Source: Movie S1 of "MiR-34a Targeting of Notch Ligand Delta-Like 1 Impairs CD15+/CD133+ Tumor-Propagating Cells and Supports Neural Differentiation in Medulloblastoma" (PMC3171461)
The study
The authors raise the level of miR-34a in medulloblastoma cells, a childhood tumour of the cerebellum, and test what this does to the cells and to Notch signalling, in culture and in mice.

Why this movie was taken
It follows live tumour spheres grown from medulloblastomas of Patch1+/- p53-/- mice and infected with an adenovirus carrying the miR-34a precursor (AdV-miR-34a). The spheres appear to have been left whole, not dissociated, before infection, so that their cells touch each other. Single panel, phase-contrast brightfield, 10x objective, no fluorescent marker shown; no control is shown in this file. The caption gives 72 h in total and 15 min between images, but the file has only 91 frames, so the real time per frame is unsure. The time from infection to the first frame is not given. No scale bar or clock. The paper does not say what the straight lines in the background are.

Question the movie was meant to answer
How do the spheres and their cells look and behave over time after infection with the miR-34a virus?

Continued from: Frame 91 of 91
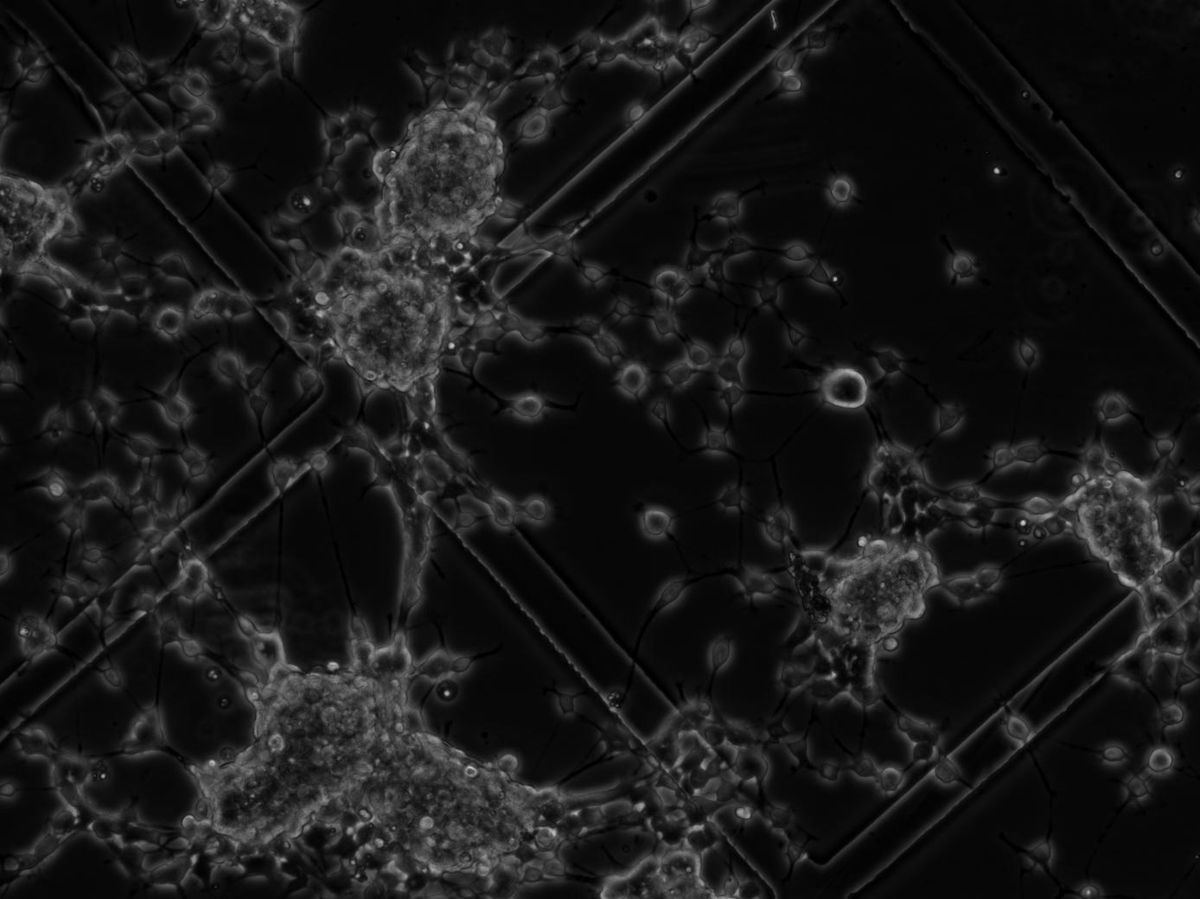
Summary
These medulloblastoma spheres balance three forces: cell-cell adhesion, grip on the dish, and probably actomyosin contraction. Frame 91 falls at about 22.5 h at 15 min per frame, or 72 h if the file spans the stated total. Adhesion dominates first: touching spheres merge and round up by frame 5 (1 or 3 h). From frames 6-12 (1-9 h) rim cells grip the dish with thin processes, and some leave; one crosses from one sphere to the next at frames 8-14 (2-10 h). By frame 32 (8 or 25 h) cells stream out and bridge neighbouring spheres, while cores stay compact. From frames 38-44 (9-34 h) traction through these bridges moves whole spheres; some links thicken and others snap. Bridging cells then draw the left-hand spheres together (frames 63-73; 16-58 h) and join that body to the large fused one (frames 75-91; 19-72 h). Somata shuttle both ways along a thin process between sphere and network, and two pass each other on it (frames 81-88; 20-70 h). The movie ends with large cohesive bodies in a network of process-bearing cells.

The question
The movie answers the question partly. It shows clearly how the spheres behave: they fuse (frames 1-5, 63-73, 83-91), attach and send out processes (frames 6-16), release migrating cells (frames 8-32) and contract into a network (frames 44-91). They neither disintegrate nor die in general; no cell division was identified, but inside the spheres one would be hard to see. Their long processes and soma movement resemble granule neurons and would fit differentiation, but also attachment and migration alone. Nor does the link to Notch follow from shape: in mouse cortical progenitors, extra miR-34a raised Notch1 and reduced neuron yield (PMC3372529), and removing canonical Notch signalling through RBP-J did not visibly change Patched-mutant mouse medulloblastoma (PMC2972267). The movie cannot say what miR-34a causes: it has no control virus, infection marker or Notch readout, and phase contrast cannot establish core viability or slower growth.

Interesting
1. Spheres fuse in two ways: by direct rim contact early (frames 1-5), and later through bridging cells that pull separate bodies together (frames 63-91). The sequence is clear, but the role of contractility is a guess. Cutting bridges with a laser, or inhibiting myosin II with blebbistatin, should slow the later fusions more if traction drives them.

2. One thin process acts as a two-way track. A soma climbs it from the rim to the network (frames 66-69), another comes down and rounds up (frames 73-81), and a third meets it, overlaps and passes it (frames 81-88). For two frames the overlapping pair looks like a dividing cell, so a division count from phase contrast could be inflated. I am confident of two cells before and after, less so of each one's identity. Sparse nuclear labelling with H2B and a virus reporter would settle it; Ki67 and neuronal markers would show whether such travellers still cycle.

3. A bridging cell or small group rounds by frames 50-53 and stays hollow-looking to the end. Its outline holds steady from frame 54, it travels several of its own widths, and processes moor it throughout, which argues against continued swelling or free floating. It could be a compact clump, an arrested cell or a response to virus; my confidence in any one is low. Nuclear, membrane-integrity and caspase dyes plus a virus reporter, compared with control virus, could separate these.

